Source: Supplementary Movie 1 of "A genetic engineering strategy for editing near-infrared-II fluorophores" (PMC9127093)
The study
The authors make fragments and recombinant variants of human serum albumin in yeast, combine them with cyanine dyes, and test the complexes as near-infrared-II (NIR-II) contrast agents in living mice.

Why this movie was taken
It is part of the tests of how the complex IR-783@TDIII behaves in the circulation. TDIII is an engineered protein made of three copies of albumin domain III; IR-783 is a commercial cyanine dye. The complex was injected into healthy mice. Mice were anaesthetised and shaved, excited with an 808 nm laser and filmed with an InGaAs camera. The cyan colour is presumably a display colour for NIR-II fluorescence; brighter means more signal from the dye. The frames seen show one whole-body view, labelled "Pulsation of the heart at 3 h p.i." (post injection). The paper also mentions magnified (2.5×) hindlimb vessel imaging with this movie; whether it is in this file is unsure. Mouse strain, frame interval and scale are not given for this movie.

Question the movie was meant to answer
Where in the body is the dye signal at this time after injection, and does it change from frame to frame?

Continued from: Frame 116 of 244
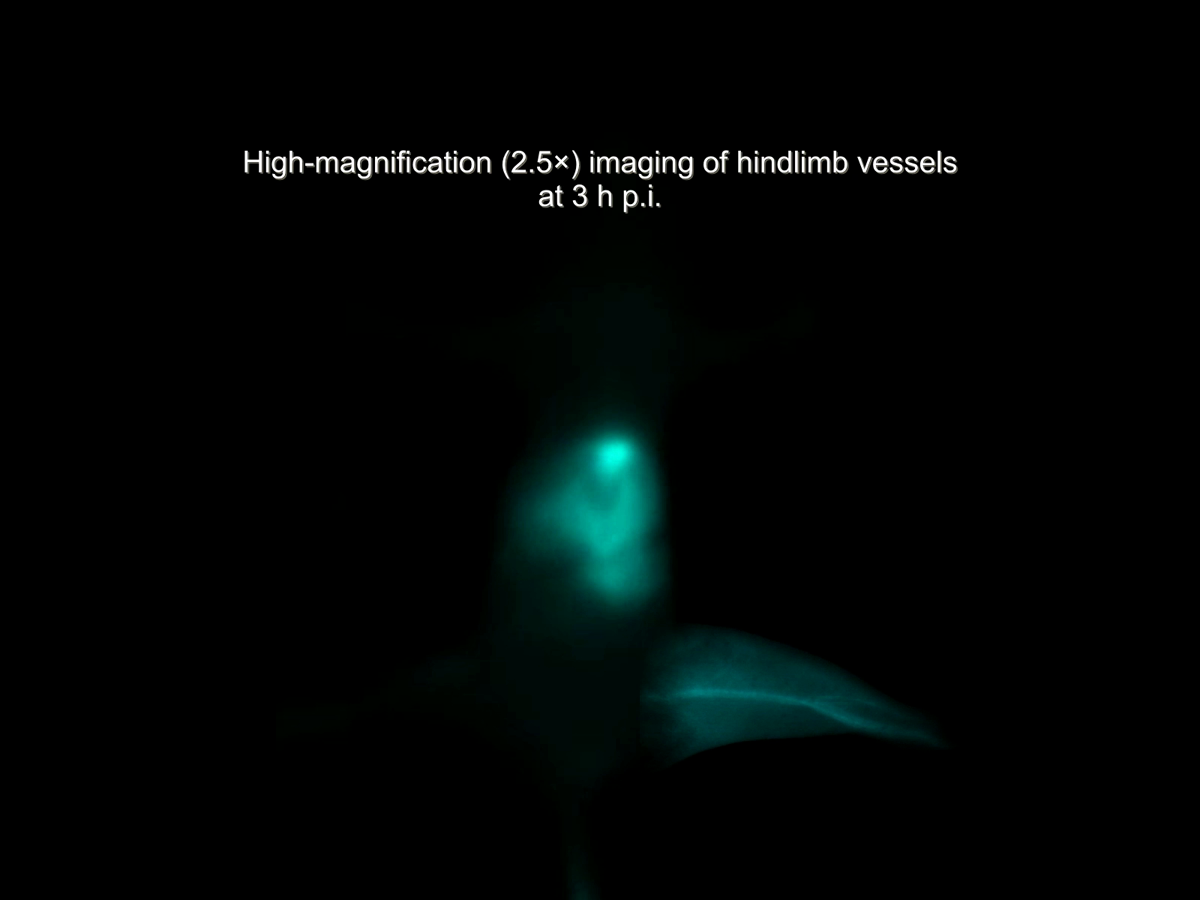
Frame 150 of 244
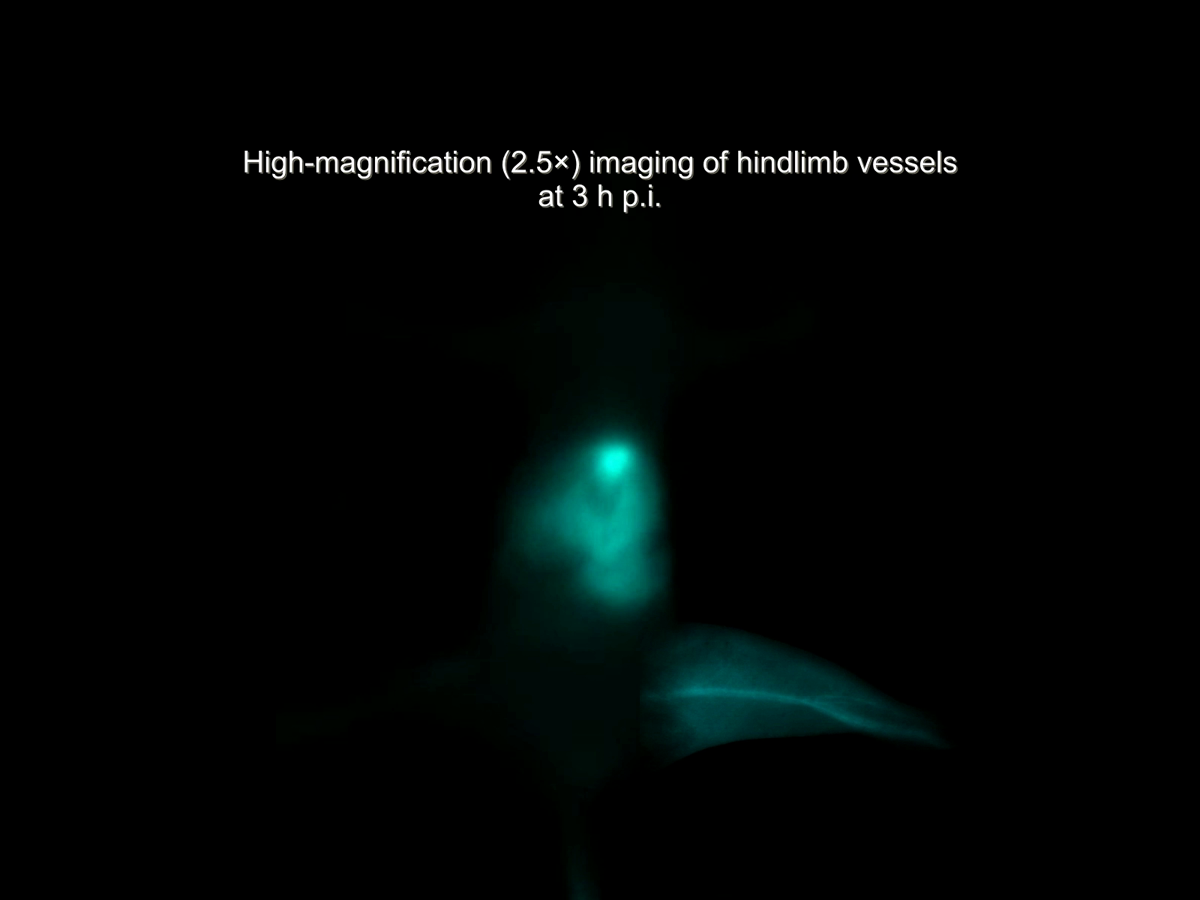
The mouse's trunk settles most of the way back toward the tail early in the interval and stays there, so the rocking seen before has reversed a second time. This repeat fits an intermittent deep breath rather than a lasting change of posture, although two events give no breathing rate.

With the trunk nearly still, the probable heart goes on cycling. It reaches a full, round state about four times, roughly eight movie frames apart, and shrinks to a narrower, tilted state after each; it is now in one of these smaller states. The probable liver follows every cycle, brightening when the heart is full and dimming when it is small, and the rear lobe's edge tends to move with it. This lockstep argues for one mechanical cycle acting on chest and abdomen, such as breathing, or a heartbeat strong enough to move the liver. Only about three camera images cover each cycle, so these should not be counted as single heartbeats.

The magnified hindlimb's main vessel and branches keep their course and their contrast against the surrounding tissue, with no visible leakage into the limb. An arterial pulse could still be too small to resolve, especially if artery and vein overlap. The heart and liver both continue a slow fade across cycles, so dye lost from one is not visibly gained by the other.

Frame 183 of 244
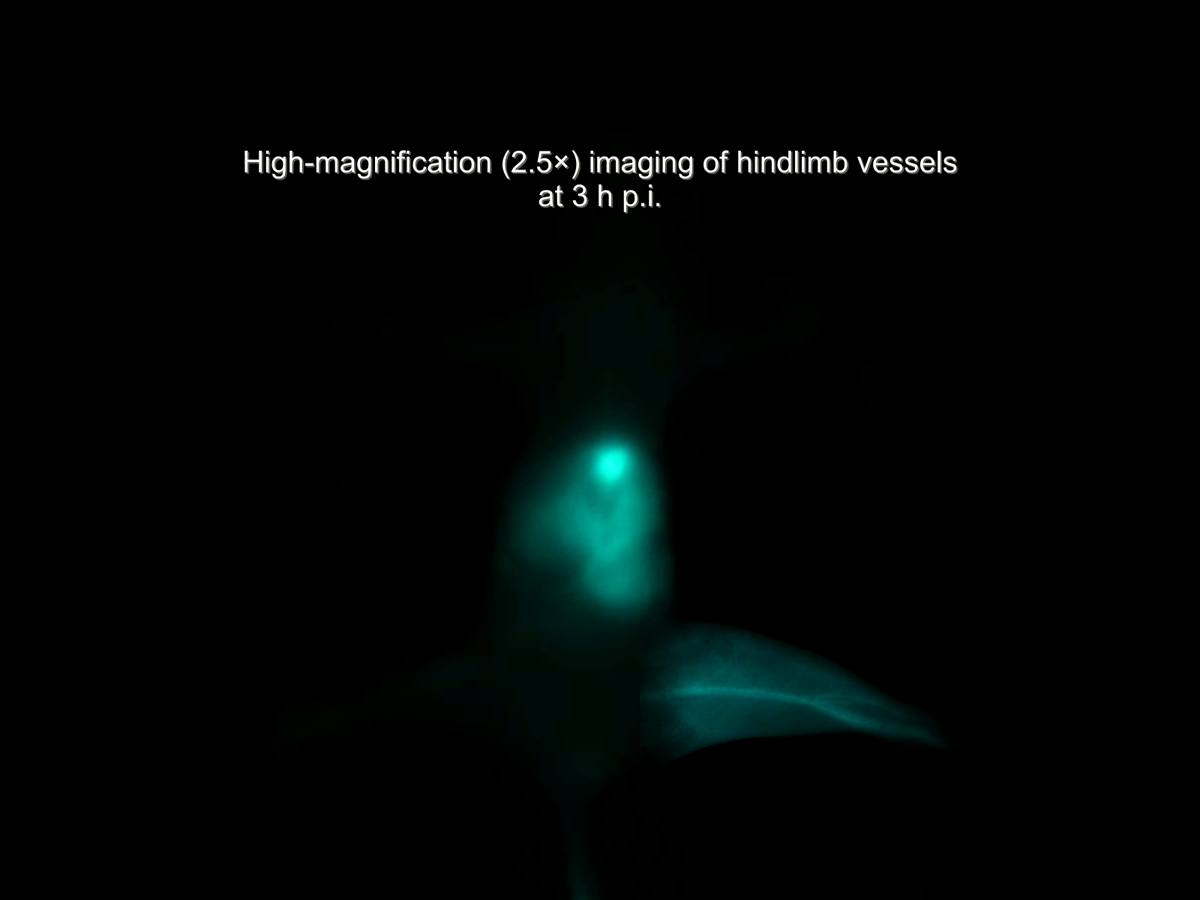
The probable heart runs through at least three more cycles while the mouse's trunk lies still, and is now near full again. Its two sides differ in speed: most refillings jump from the narrow, tilted shape to a bright, round state between two successive camera images, while the shrinking often passes through an intermediate size first. A chamber that fills and ejects could produce such a sequence, but so could a quick breath followed by a slower return. With only about three images in each cycle, the apparent order could also come from sampling a faster rhythm.

At its fullest, the heart sits slightly nearer the tail, the probable liver is brighter and the rear lobe's edge lies a little farther back, all reversing when the heart is small. The diaphragm therefore probably takes part. The whole-body rocking does not recur, so if it reflects deep breaths, they are irregular.

The magnified hindlimb's vessel shows no visible pulse, widening or loss of contrast. The vessel and the tissue around it brighten together by only a few percent, which does not suggest leakage. The liver's signal falls by about 3% between full states, continuing its slow fade, and this may be bleaching or display rather than clearance.

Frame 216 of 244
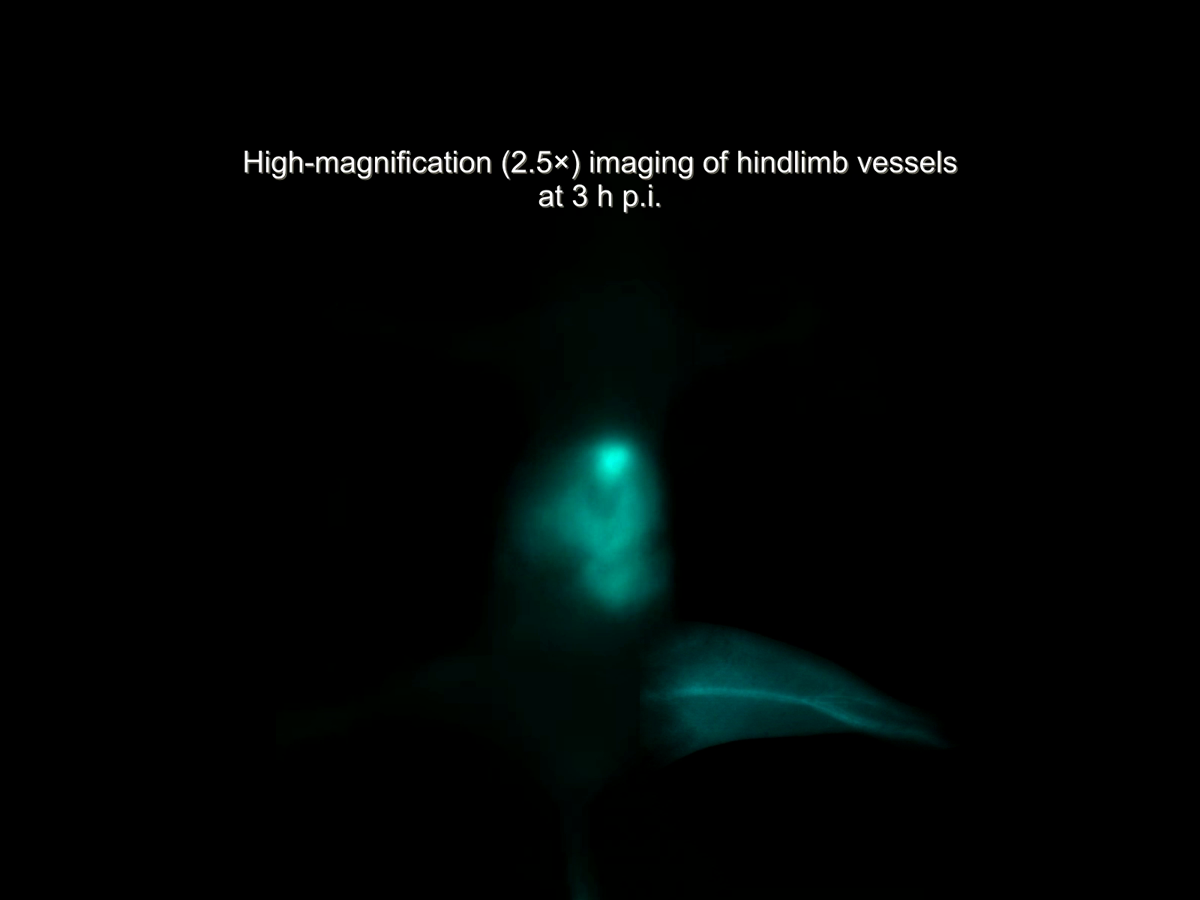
The probable heart alternates four or five times between a full, round state and a smaller, tilted one, and it is in a smaller state now. Each time it shrinks its tailward side retreats, so the remaining signal sits closer to the head. Emptying of labelled blood in systole could do this.

Breathing is at least as strong a competitor, because the abdomen changes with the heart in every cycle. When the heart is small, the darker zone between heart and probable liver is darker, the liver is dimmer, and the two abdominal lobes tend to separate at a clearer notch. Rhythmic inflation of the lung could probably darken that zone, and diaphragm movement would shift the liver at the same time. A heart that simply withdraws from the zone would darken it too. Sparse sampling may mix both rhythms.

The magnified hindlimb vessel keeps its course and contrast without a clear pulse, so blood in the limb shows no visible loss of dye. The heart returns to nearly the same size at each filling, but its centre is too bright for the display to show a small loss, and the probable liver is still fading slowly.

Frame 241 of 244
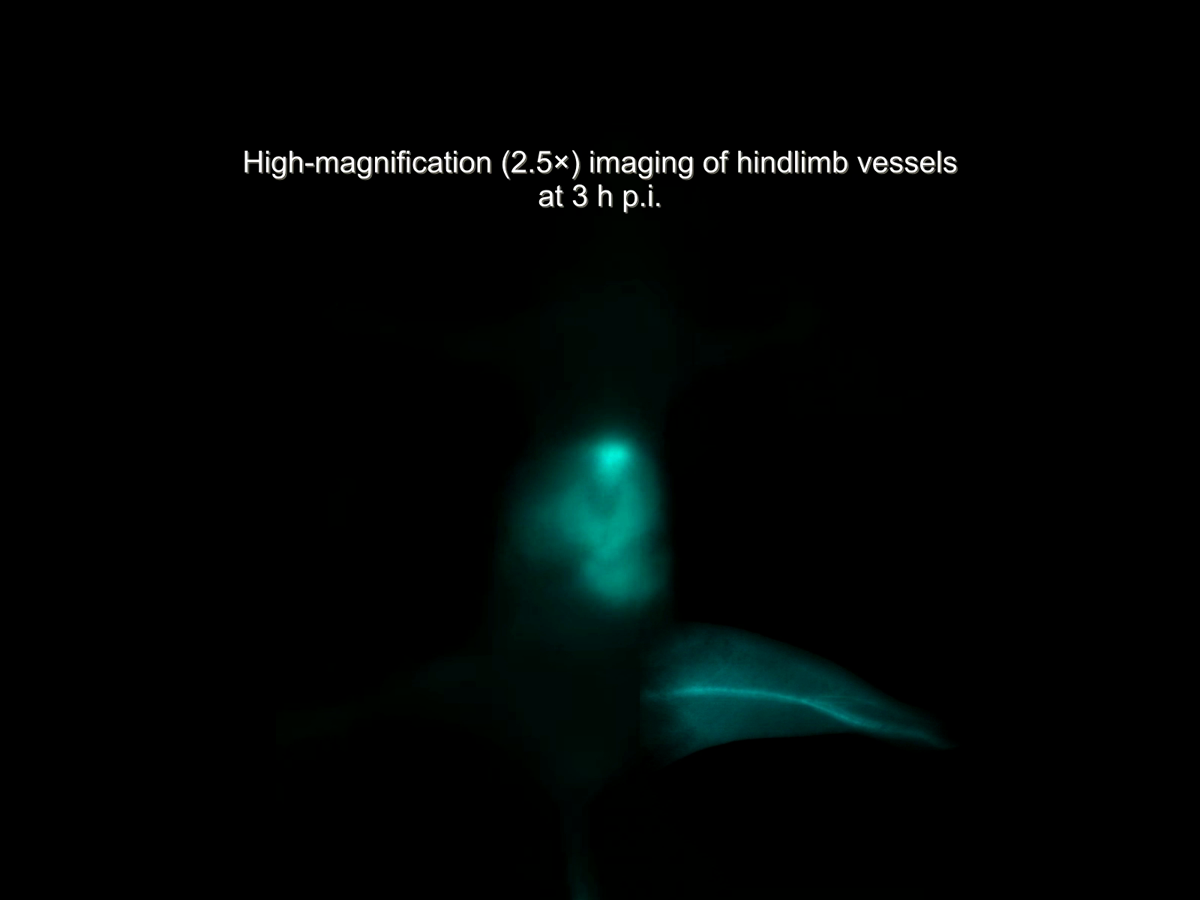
The hindlimb's main vessel becomes progressively brighter against its surroundings in the later part of the interval. After holding steady, it gains about a quarter in brightness along its whole course, including the stronger branch toward the foot, while neighbouring tissue gains only about a tenth. The rise is smooth rather than pulsatile, the vessel does not widen and the limb's outline stays in place. More labelled blood in the vessel is possible, but sharper focus, a vessel lying closer to the skin, or changed gain in this separately magnified view could contribute. Leakage would have reduced the contrast, so this change argues against it.

In the chest, the probable heart completes four fill-and-shrink cycles. It is bright and round when full, smaller and tapered toward the liver between, and has just shrunk again. Full states return each time, so the current dimness reflects its phase rather than dye clearance.

The abdomen follows closely: the probable liver brightens with each filling and dims with each shrinkage, although the notch between its lobes can be seen in both states. Heart and liver therefore share one mechanical cycle, from breathing or from a heartbeat that moves the liver. Without a frame interval, the rhythm cannot be measured.

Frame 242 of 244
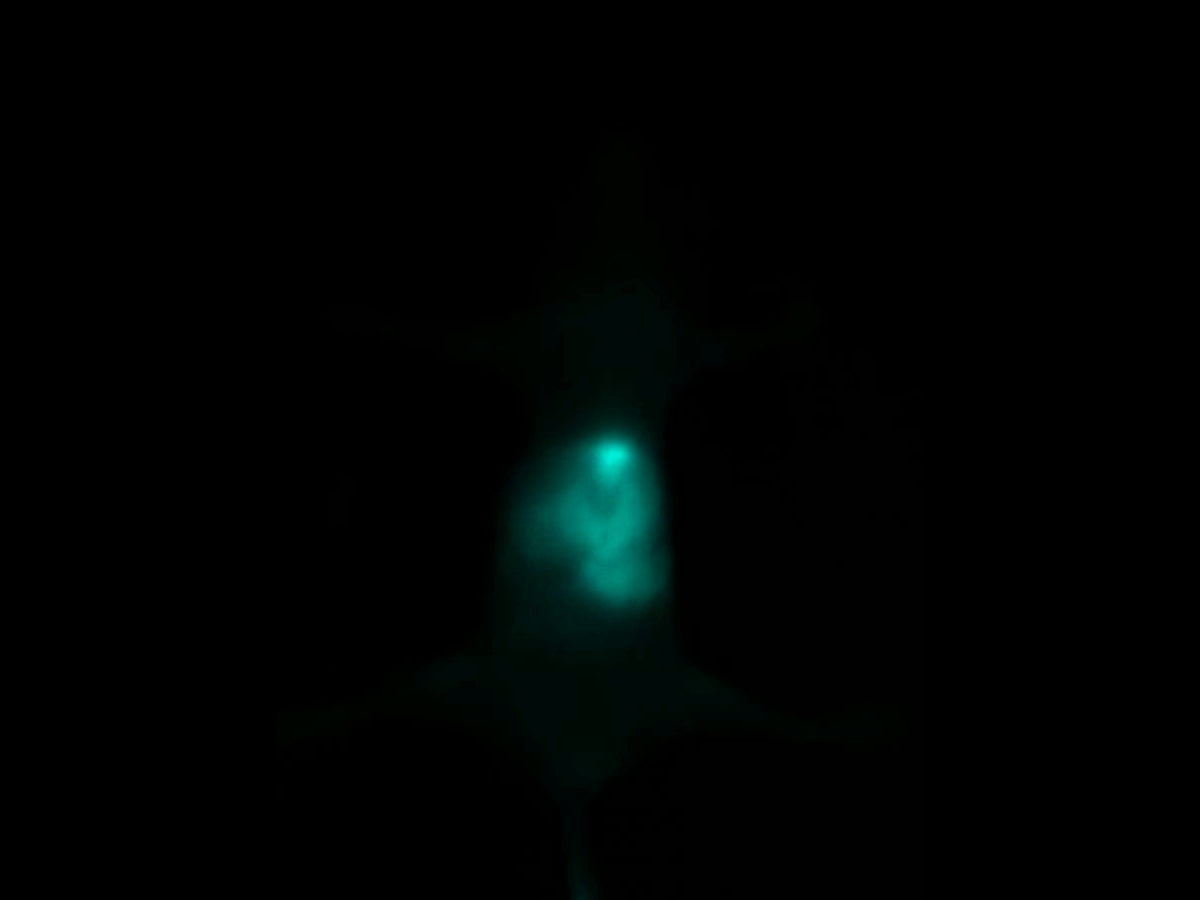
The mouse's hindlimb has not lost its dye. The magnified view has been taken away, leaving the limb at whole-body scale, where it is again barely visible. Real clearance could not empty the main vessel and the surrounding tissue together in one frame while the heart and probable liver keep their signal. The vessel's blood still carries dye, but in the whole-body view a thin labelled column is probably blurred into the limb and too weak for a display range set by the heart. Exposure may also differ between the views, so limb and trunk dye cannot be compared.

The probable heart and the abdominal lobes are unchanged because the same camera image of the body is still being held, so this step carries no new information about filling or breathing. The brightest signals remain the heart, still in its small state, and the probable liver.

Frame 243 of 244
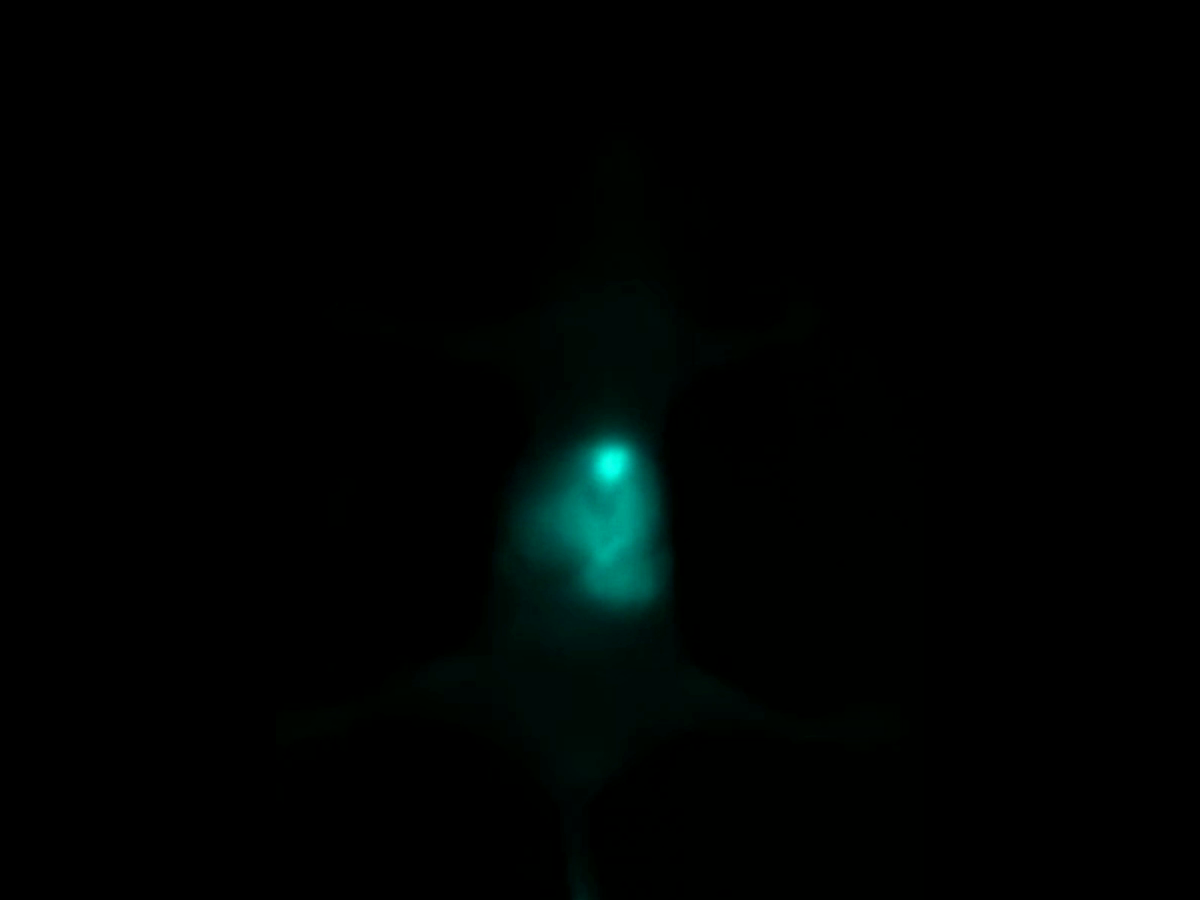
The probable heart refills with dye-carrying blood in a single step, going from a small, dimmer shape that tapers toward the liver to a compact, round and much brighter one centred slightly nearer the tail. The pelvis, hindlimbs and tail base hold still, so whole-body rocking cannot explain this. The quick recovery supports the earlier reading that the dimness was mechanical, since dye cleared from blood could not return so fast.

The abdomen changes in the same step. The probable liver brightens, its rear edge moves slightly toward the tail, and a brighter oblique band stands out where the rear lobe meets the front part. A moving diaphragm could shift heart and abdominal organs together, so breathing probably contributes alongside diastolic filling. Most earlier refills were just as abrupt, completed between one camera image and the next, so this one is an ordinary cycle and the camera is too slow to show its course.

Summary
IR-783@TDIII pairs a cyanine dye with linked albumin domains, which probably slow the dye's escape from blood; the film does not test this, and rescue by mouse FcRn may be weak for a human protein (PMC6168492). At 3 h after injection, a compact chest focus, probably the heart, is brightest, above a lobed abdominal signal that fits the liver, perhaps with gut or spleen. The heart focus alternates between full and smaller, tilted shapes, about every 10 movie frames early and every 7–8 later, and the liver brightens and dims in step. Filling and ejection of labelled blood could cause this, but the lockstep points to breathing too. Near frames 75–85 and 110–116 the organs slide tailward and then the body jerks headward, returning by frames 91 and 120, perhaps with deep breaths. From frames 102 to 241, a magnified inset shows dye in a branching hindlimb vessel with no clear pulse or visible leakage; the vessel brightens after about frame 220. Each camera image is held for several movie frames and the true interval is unknown, so no rates can be given.

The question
The movie answers this partly. Frames 1, 85 and 243 put the strongest signal in the probable heart, then the probable liver; frames 102 to 241 add the hindlimb vessel and a diffuse glow around it. Organ names are inferred from position. The signal does change: heart and liver vary together and recover, the trunk shifts reversibly, and the trunk's bright signal fades slowly. Comparing full states, the abdomen loses about a fifth of its displayed brightness between the start and frame 243, and the heart's bright area shrinks as well. No dye visibly travels between organs. Heartbeat cannot be separated from breathing with about three camera images per cycle, and one time point cannot show circulation half-life.

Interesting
1. The heart and the abdomen change in lockstep: when the heart is small, the gap behind it is darker, the liver is dimmer and its rear edge tends to lie closer to the head, while the pelvis stays still. I am confident of the link but not of its cause, which could be breathing, a heartbeat that moves the liver, or both. Simultaneous ECG, respiratory recording and faster imaging would separate them.

2. Heart and liver fade slowly together, most where the displayed signal is strong and not visibly in the pelvis or neck; the heart's clipped centre hides its share. In other work IR-783 on albumin bleaches under continuous laser light (PMC9254253), but uneven illumination or display scaling is also possible, and clearance so soon is less likely; confidence is low. Raw intensities, a fluorescent reference and a laser-off interval would test this.

3. The hindlimb vessel gains about a quarter in brightness from frame 220 to 241, its tissue only about a tenth, without widening. More labelled blood, better focus or changed gain could explain it. Raw data and focus-locked imaging would tell. The rear abdominal lobe also remains unidentified: another liver lobe, spleen, or gut receiving dye in bile. Ex vivo organ imaging would distinguish these.

